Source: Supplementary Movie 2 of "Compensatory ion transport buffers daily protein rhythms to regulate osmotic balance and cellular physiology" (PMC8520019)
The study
The authors use cultured mouse fibroblasts and heart cells to ask how cells handle daily changes in soluble cytosolic protein, measuring ions, cell volume and the motion of inert particles in the cytosol.

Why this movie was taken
It tests the particle-tracking method. Quantum dots (about 20 nm) were delivered into the cytosol with cell-penetrating polymers (cells probably mouse fibroblasts; the type is not stated for this movie). Four panels, left to right: cells challenged with medium at 175, 350, 435 and 900 mOsm; medium elsewhere in the study was about 340 mOsm. Grey spots are quantum dot fluorescence (spinning disk confocal). Coloured lines are computed tracks, coloured by effective diffusion from 0 (blue) to 0.43 µm²/s (red). A chart at right plots diffusion coefficient per condition. Methods give 62.5 images per second (10 ms exposure), 1000 per recording; playback speed is not stated. The scale bar's length is not printed (1 µm in a related figure).

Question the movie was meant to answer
Does the osmolality of the medium affect how quantum dots move inside cells, and if so how?

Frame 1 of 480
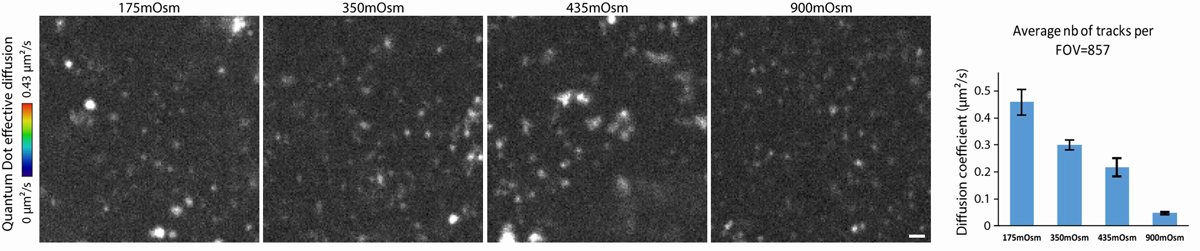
The cytosol of these cells is a crowded fluid of proteins, ribosomes, cytoskeleton and membranes, and the quantum dots are inert passengers within it, jostled by thermal collisions and by the cell's own active stirring. At about 20 nm, close to ribosome size, a dot would diffuse at tens of µm²/s in water, so the chart's roughly 0.3 µm²/s at 350 mOsm, near the usual medium, implies strong hindrance by the cell interior.

Osmotic challenge changes that interior without adding protein. Animal cell membranes pass water readily, so hypotonic medium (175 mOsm) should swell cells and dilute their macromolecules, while 435 and especially 900 mOsm should draw water out and concentrate them. The chart already gives the measured outcome: about 0.46, 0.30, 0.22 and 0.05 µm²/s with rising osmolality.

At this moment dots are scattered through all four fields, with no tracks drawn yet. Most are faint points, probably single dots or small groups; the brighter clumps, conspicuous at 435 mOsm, may be aggregates or dots trapped in endosomes, which would move slowly whatever the crowding. Cell edges and volume are not visible, and one frame cannot reveal mobility, so swelling and shrinkage remain inferred.

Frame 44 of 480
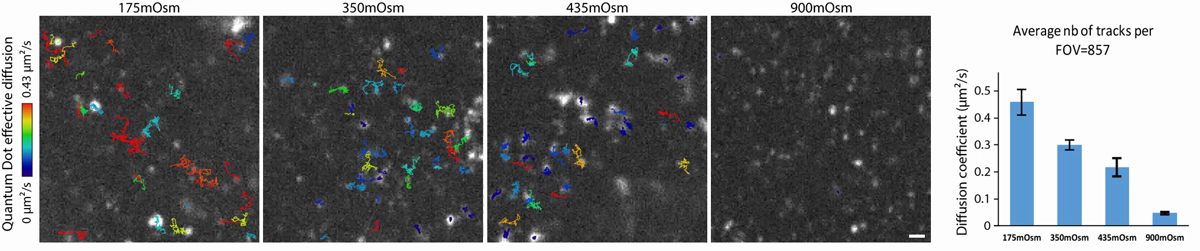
The dots explore the cytosol by random, repeatedly reversing walks, as expected of thermally driven particles rather than cargo hauled along microtubules, and their reach depends on osmolality. At 175 mOsm several tracks spread into long, tangled paths rated near the top of the diffusion scale, probably because water entry has diluted the macromolecules and widened the gaps between obstacles. At 350 mOsm most walks are more compact and of low to intermediate rating. At 435 mOsm many are tight knots rated near zero, though a few dots still move fast.

The cytosol at 900 mOsm holds nearly all its dots in place. Some 95 are visible there, and about nine in ten of their sites are still occupied at frame 44, against roughly half at 350 and 435 mOsm and no more than chance at 175 mOsm. These counts cover dots away from tracks. Only two 900 mOsm dots are tracked, both as tiny specks rated near zero. Caging in a dense cytosol, endosomal trapping and sticking could all look like this.

Mobility also varies within each condition: at 175 mOsm a slow dot wanders beside a fast one, so local structure or particle size matters too. Bright clumps at 435 mOsm are mostly slow or untracked, as aggregates or endosomal dots would be, and may exaggerate that panel's slowing. At 175 mOsm, however, one bright spot travels along a fairly highly rated walk, so brightness alone does not mean trapping.

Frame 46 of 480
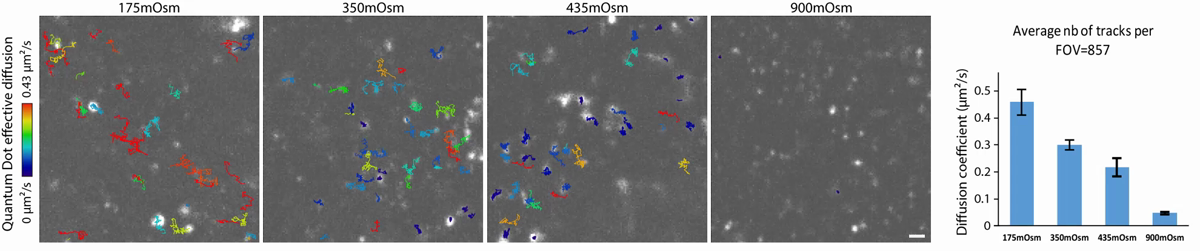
The cytosol shows no new response over these two frames: the dots keep jiggling and the ranking of mobility across osmolalities is unchanged. That is expected if playback keeps every camera image, which is not stated. Two images would then span about 32 ms, in which a dot diffusing at 0.46 µm²/s typically moves about 0.24 µm and one at 0.05 µm²/s only about 0.08 µm. The background brightens in all four panels together, so it is a display change rather than more quantum dots or a cell response.

At 900 mOsm the two tracked dots barely leave their starting points, and the many untracked dots around them also hold position. That is stiller than free diffusion at the chart's 0.05 µm²/s would allow over the movie so far, about 0.4 µm in 0.7 s on the same timing. Many visible dots are therefore probably caged, bound or enclosed rather than merely slowed, although a cytosol concentrated by water loss could itself form the cages.

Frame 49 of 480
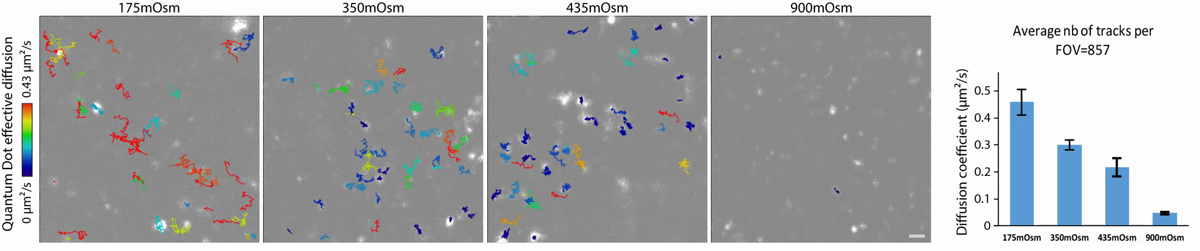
The cytosol shows no new osmotic response in this interval, and the order of mobility is unchanged. Dots at 175 mOsm add small steps to already sprawling paths, while the two tracked dots at 900 mOsm hardly leave their sites, so their confinement persists.

What does change is which dots are being followed: a few short tracks start at 175 and 350 mOsm. No drawn track disappears, even where a dot may no longer be followed, so a path on screen need not mark a dot still in view. In a thin confocal section, dots in a more fluid cytosol should wander out of focus sooner, and single quantum dots are known to blink, so the fastest ones may be followed only briefly while hindered dots remain in view. Track length on screen therefore mixes mobility with observation time, making the fitted diffusion rating the safer comparison.

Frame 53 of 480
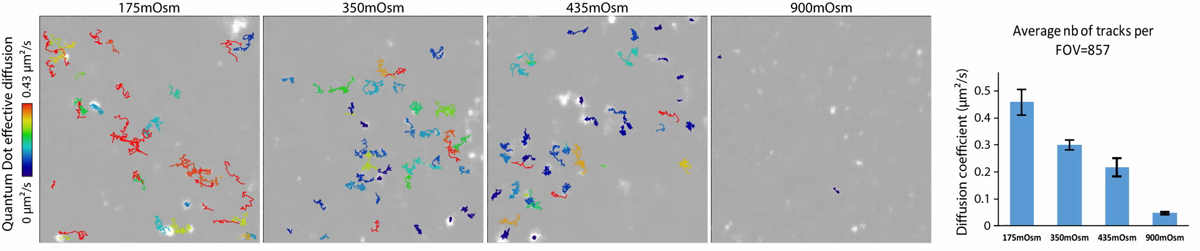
The cytosol holds a steady state over this interval: dots keep their condition-dependent mobility, and no osmotic response is visible. If every camera image is shown, four frames span about 64 ms, whereas volume recovery takes about 9 s in rat kidney tubule cells and at least ten times longer in cultured kidney lines (PMC2809319). The dots therefore probably sample an almost unchanging interior in each condition.

At 175 mOsm, a dot near the edge of the field that was only a speck at frame 49 draws out a short path, and another fairly fast dot begins a track beside a large established walk elsewhere in the field. The first was rated near the top before it had travelled far, so the rating is probably fitted to the whole track and would not reveal a dot speeding up or slowing down midway. At 435 mOsm the slow dots keep retracing their compact knots, consistent with crowding or local caging. At 900 mOsm the same two tracked dots stay within a few tenths of a micrometre of their starting points.

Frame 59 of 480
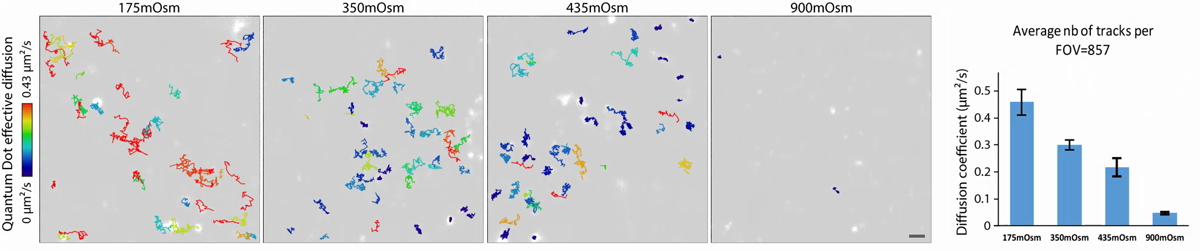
The cytosol stays in the same steady state, with mobility still falling as osmolality rises and no sign of swelling, shrinkage or recovery. Dots at 175 mOsm lengthen their wandering paths slightly and those at 435 mOsm mostly rework compact knots. One of the two tracked dots at 900 mOsm has now traced a streak of about 0.4 µm and the other remains a speck, so even there a dot can shift a little. A newly followed dot at 350 mOsm is too briefly tracked to judge.

The scale bar, now visible, hints at the space being sampled. If it is 1 µm, each field is only about 14 µm across, smaller than a typical spread fibroblast, so each panel probably shows part of one cell or a few cells. That could explain the absence of cell edges, and the larger 175 mOsm walks would reach only a few micrometres. The differences between panels could then include local variation in cell architecture as well as osmolality; the chart's many tracks are the stronger evidence.

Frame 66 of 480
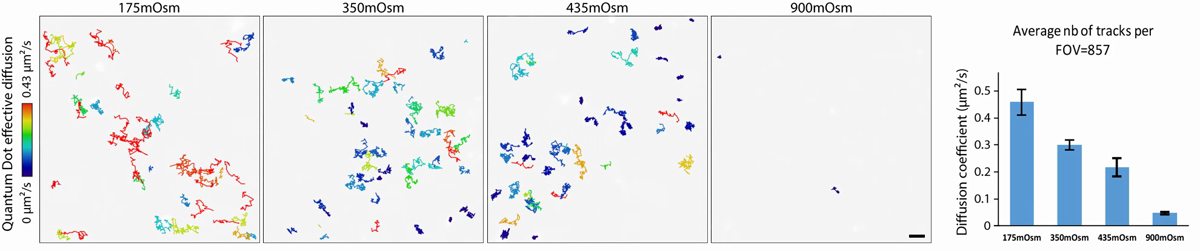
The cytosol shows no new response in this interval. Established walks at 175, 350 and 435 mOsm keep nearly the same shapes and ratings, a few short tracks appear at 350 mOsm, and the two followed dots at 900 mOsm remain confined. The dots themselves fade into a brightening background in all four panels at once, which is a display fade rather than bleaching or loss of dots, so tracks can no longer be checked against them.

The chart suggests why hypertonic medium has the stronger effect. Halving osmolality from 350 to 175 mOsm raises diffusion only about 1.5-fold, whereas raising it about 2.6-fold to 900 mOsm cuts diffusion roughly sixfold. In fission yeast, hyperosmotic shocks reported to roughly double the concentration of the cytoplasm cut the median diffusion of 40 nm particles by over 90% (PMC10027447), so water loss at 900 mOsm probably closes many gaps a 20 nm particle could use. Cytoskeletal compaction or sticking could add to this; the tracks cannot separate them.

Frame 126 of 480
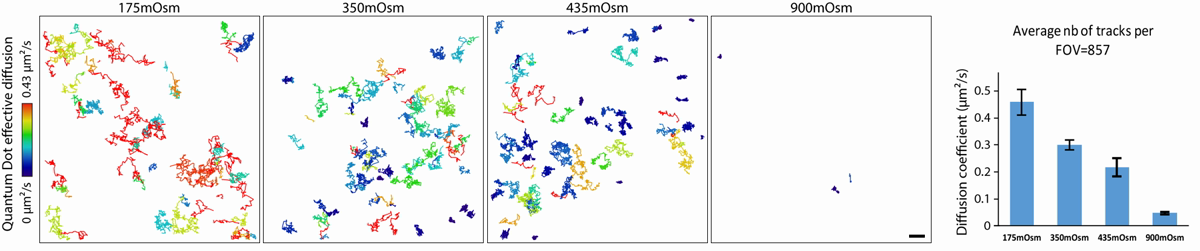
The cytosol at 175 mOsm lets dots of very different mobility explore the same places. A fast walk spreads over the patch where a slower dot had made a compact tangle, and elsewhere a higher-rated walk covers an older slow track before leaving it. Fixed local architecture alone therefore cannot explain the spread in mobility: particle size, transient binding or depth within the section probably contribute, though a re-detected dot could account for the second case.

Osmotic ranking persists. New walks at 350 mOsm are mostly low to intermediate, and compact knots still dominate at 435 mOsm, although a few new fast walks show that its cytosol retains passable routes. At 900 mOsm only one short track joins the two confined dots.

Growing coverage is accumulated sampling, not rising mobility, because finished tracks apparently remain drawn.

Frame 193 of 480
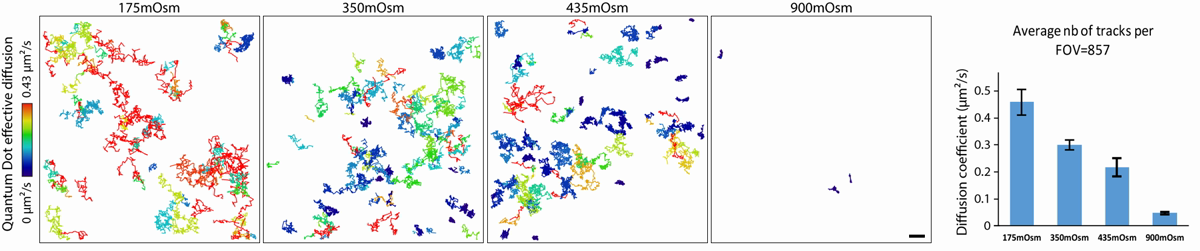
The cytosol at 350 mOsm hinders its dots without necessarily trapping them. One newly followed dot, rated near zero, begins as a speck and keeps spreading into an open tangle, while another slow dot stays in the same tight knot. The first is probably diffusing slowly through crowded fluid; the second looks more like a caged, tethered or endosome-held particle, unless its track has simply ended. Faster dots also cross ground covered by slower walks here, so the mixed mobility seen at 175 mOsm extends to near-normal osmolality.

At 435 mOsm top-rated steps fill in the space between fast walks already drawn there, and another top-rated dot crosses ground covered by slower walks, again showing passable routes among slower neighbours. Outlying dots remain compact knots; some could be stuck to membrane or glass rather than slowed by cytosol. At 175 mOsm fast walks fill in further. At 900 mOsm the few tracked dots barely extend, consistent with strong hindrance. No condition shows a change in osmotic response.

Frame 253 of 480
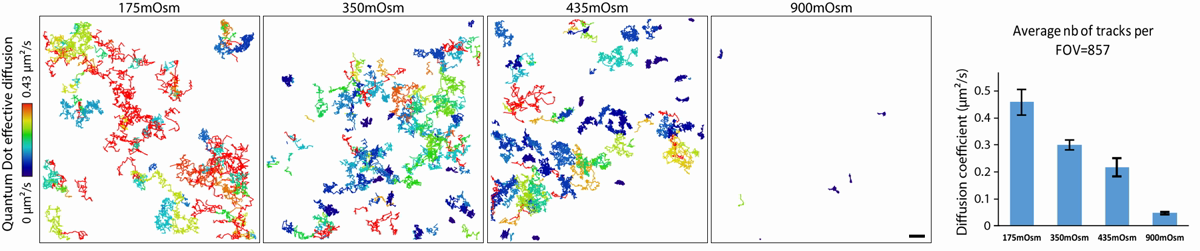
The cytosol at 350 mOsm can hold a dot locally and then let it go. One slow dot that had reworked a dense knot begins to leave along one side by frame 213 and, by the current frame, has built a second, looser tangle beside the first. This looks like escape from a temporary cage of cytoskeleton or membrane, or release from weak binding, so a compact knot need not mean permanent trapping. Chance wandering or a tracking switch to a neighbouring dot could look the same. The rating stays low throughout, as expected if it is one value per track, and so would hide such a change. A faster dot nearby spreads its tangle steadily, while another compact knot stays unchanged.

At 900 mOsm, a new short walk rated intermediate to high shows that some movement may remain possible in concentrated cytosol, though so few steps make its rating uncertain. Another newly followed dot there stays nearly in place, so strong hindrance still dominates.

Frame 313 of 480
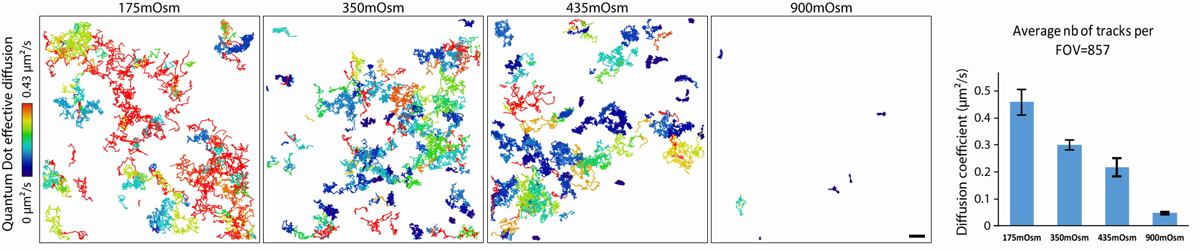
The cytosol at 350 mOsm continues to give neighbouring dots very different mobility. From about frame 273 a low-rated dot builds a dense tangle over ground already crossed by an intermediate-rated walk, while soon afterwards a top-rated dot spreads nearby and pushes into an empty gap, reaching a slow dot's track. Passable space and hindered particles thus lie within about a micrometre in projection. Particle size, reversible binding or depth in the section probably contribute, and sites visited at different moments need not have had identical structure.

At 900 mOsm, a second track starts at about frame 273 on top of the short walk that had been rated intermediate to high, and spreads about 1.3 µm at a lower, intermediate rating. The older walk keeps its rating, so this is a separate track, perhaps of the same dot found again. Two mobile tracks at one site support my earlier suggestion that concentrated cytosol still leaves some passable places. The other tracked dots barely extend, and the osmotic ranking holds.

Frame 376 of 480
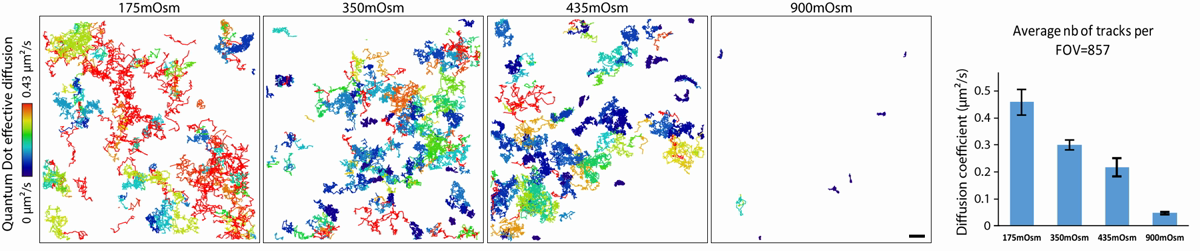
The cytosol at 435 mOsm, though probably concentrated by water loss, still lets some dots travel between crowded patches. An intermediate-rated dot sends a thin strand out of a dense tangle by frame 323, wanders around the strand's end, then loops further by frame 365. This resembles the escape seen at 350 mOsm, so temporary caging probably occurs here too, although an overlapping second track could mimic it. From about frame 345, a fairly high-rated walk also spreads across a patch already filled by a slow tangle and beyond it. Slow and fast dots sharing one place again points to particle size, binding or depth rather than fixed local barriers alone.

At 900 mOsm, another dot is followed from about frame 355 and stays near its starting point, while a low-rated neighbour of the small cluster lengthens only slightly. These sparse tracks support strong hindrance, but sticking remains possible. Elsewhere mobility shows no new osmotic response.

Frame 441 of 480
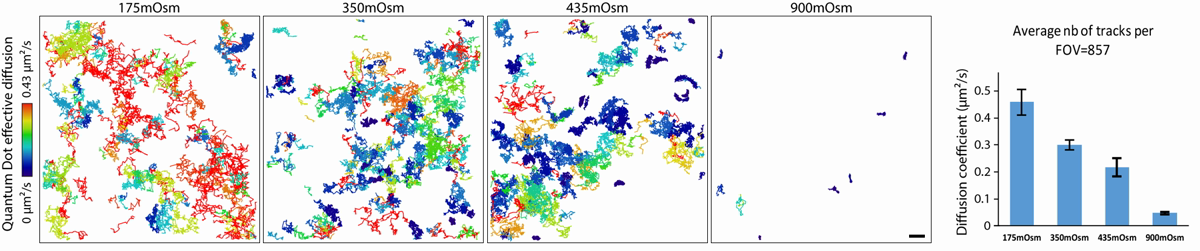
The cytosol at 350 mOsm keeps letting quicker dots through places where others are held back. From about frame 387 a dot of fairly high rating crosses a slow, dense tangle and by frame 409 reaches past its edge. From about frame 409 an intermediate-rated dot works into a loop left open by an earlier walk and gradually fills it, so that gap was unsampled rather than blocked. Empty patches are therefore weak evidence of organelles or other barriers. By contrast, a low-rated dot that appears after about frame 430 makes only a small knot beside an older one, perhaps caged, bound or simply larger.

At 900 mOsm one more dot is followed from about frame 400 and spreads slowly over some 0.7 µm, rated low but not immobile, so this cytosol too lets some dots creep. So few tracks cannot reflect a shortage of dots, since about 95 were visible there before the display fade. Track selection is the likelier reason, perhaps passing over dots that hardly move or are too faint. Established walks at 175 and 435 mOsm change little, and the osmotic ranking holds.

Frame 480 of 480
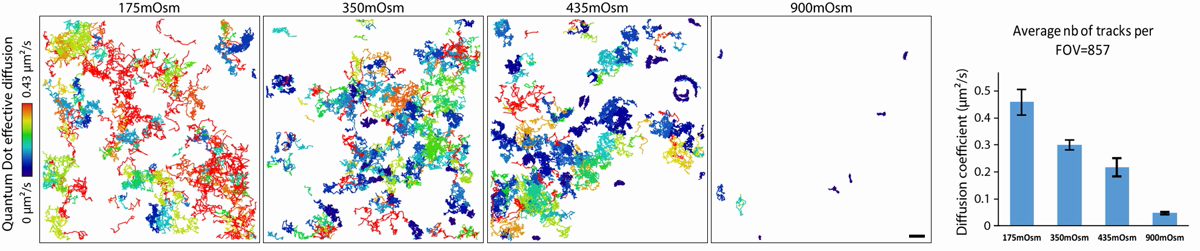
The cytosol at 350 mOsm again lets a held particle go: a dot in a near-zero-rated knot sends a thin strand out by frame 473 and makes a small new cluster at its end by frame 480. That resembles the earlier release from temporary caging or binding, though a track switch is possible. Nearby, faster dots enter unsampled gaps, one reaching past a slow tangle between frames 467 and 480.

At 435 mOsm, near-zero-rated tracks extend an arc into a partial ring about 1.5 µm across. A curved band of quantum dot fluorescence was already visible at this site before the display fade, so the tracks follow a real structure. Dots are probably lining or held inside a rounded compartment such as an endosome or vacuole, which remains a guess because no membrane is labelled. Such dots would report binding or enclosure rather than crowding.

At 900 mOsm the most recently followed dot keeps creeping, to about 1 µm, while the other tracks barely change. Overall, movie and chart agree that rising osmolality slows dots, probably mainly by concentrating macromolecules through water loss, although the many dots that held still at 900 mOsm may also be caged or stuck.

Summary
The cytosol hinders 20 nm quantum dots, and water movement across the membrane probably sets how strongly: hypotonic medium should swell cells and dilute macromolecules, hypertonic medium concentrate them. The dots make random, reversing walks. By frame 49, the 175 mOsm cytosol already holds sprawling, mostly high-rated walks; 350 mOsm is mixed, 435 mOsm has many slow knots, and at 900 mOsm only two dots are tracked and barely move. Up to frame 44, while the dots themselves are visible, about nine in ten dot sites at 900 mOsm stay occupied, against about half at 350 and 435 mOsm and chance level at 175 mOsm. The order persists to frame 480 without visible adaptation. The movie spans about 7.7 s if each frame is one camera image, or about 15 s by the clock in the paper's other movie of equal length; volume recovery in cultured kidney lines takes a minute or more (PMC2809319). Growing coverage is accumulated sampling, not rising mobility.

Slow and fast dots share places at 175 mOsm by frame 126, and later at 350 and 435 mOsm. A few apparently held dots leave their knots: at 350 mOsm around frames 213–253 and 467–480, and at 435 mOsm around frames 323–365. At 900 mOsm only a few more dots are followed; most are confined, but tracks at two sites spread over 1–1.3 µm.

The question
Yes: higher osmolality goes with slower quantum dots. The chart gives about 0.46, 0.30, 0.22 and 0.05 µm²/s at 175, 350, 435 and 900 mOsm, and the tracks show the same ranking at frames 49, 126, 313 and 480. The movie answers whether osmolality matters clearly, but how it acts only partly. Concentration of macromolecules by water loss is the likely cause, yet cell volume and protein concentration are not shown, and aggregation, endosomal trapping or sticking could contribute. Each panel is one small field, and 900 mOsm has only a handful of tracks although about 95 dots are visible, so the size of the effect rests on the chart.

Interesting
First, some dots at 350 and 435 mOsm seem to leave compact knots (frames 213–253, 323–365, 467–480), suggesting temporary caging or reversible binding. Confidence is low to moderate, because overlapping tracks or identity switches look similar. Sparser, inert-coated dots, step-by-step analysis and actin disruption would test it.

Second, near-zero-rated tracks at 435 mOsm form an arc, then a partial ring by frame 480, where a curved band of dot fluorescence was visible before the display fade. Dots probably line or fill a rounded endosome or vacuole. That a structure is there seems fairly sure, its identity a guess; imaging dots with membrane, endosome and lysosome markers would test it.

Third, mobility falls disproportionately in strong hypertonic medium: about 1.5-fold from 175 to 350 mOsm, but sixfold from 350 to 900. Most visible dots at 900 mOsm hold stiller than free diffusion at 0.05 µm²/s would allow, while a few creep a micrometre, so caged or stuck dots may coexist with mobile ones. Gaps may be approaching dot size as the cytosol compacts; in fission yeast, hyperosmotic shock both slows 40 nm particles and widens their spread in mobility (PMC10027447). I trust the chart's trend moderately, the mechanism less. Finer osmolality steps, several particle sizes, volume measurements and a return to isotonic medium would separate crowding from sticking.

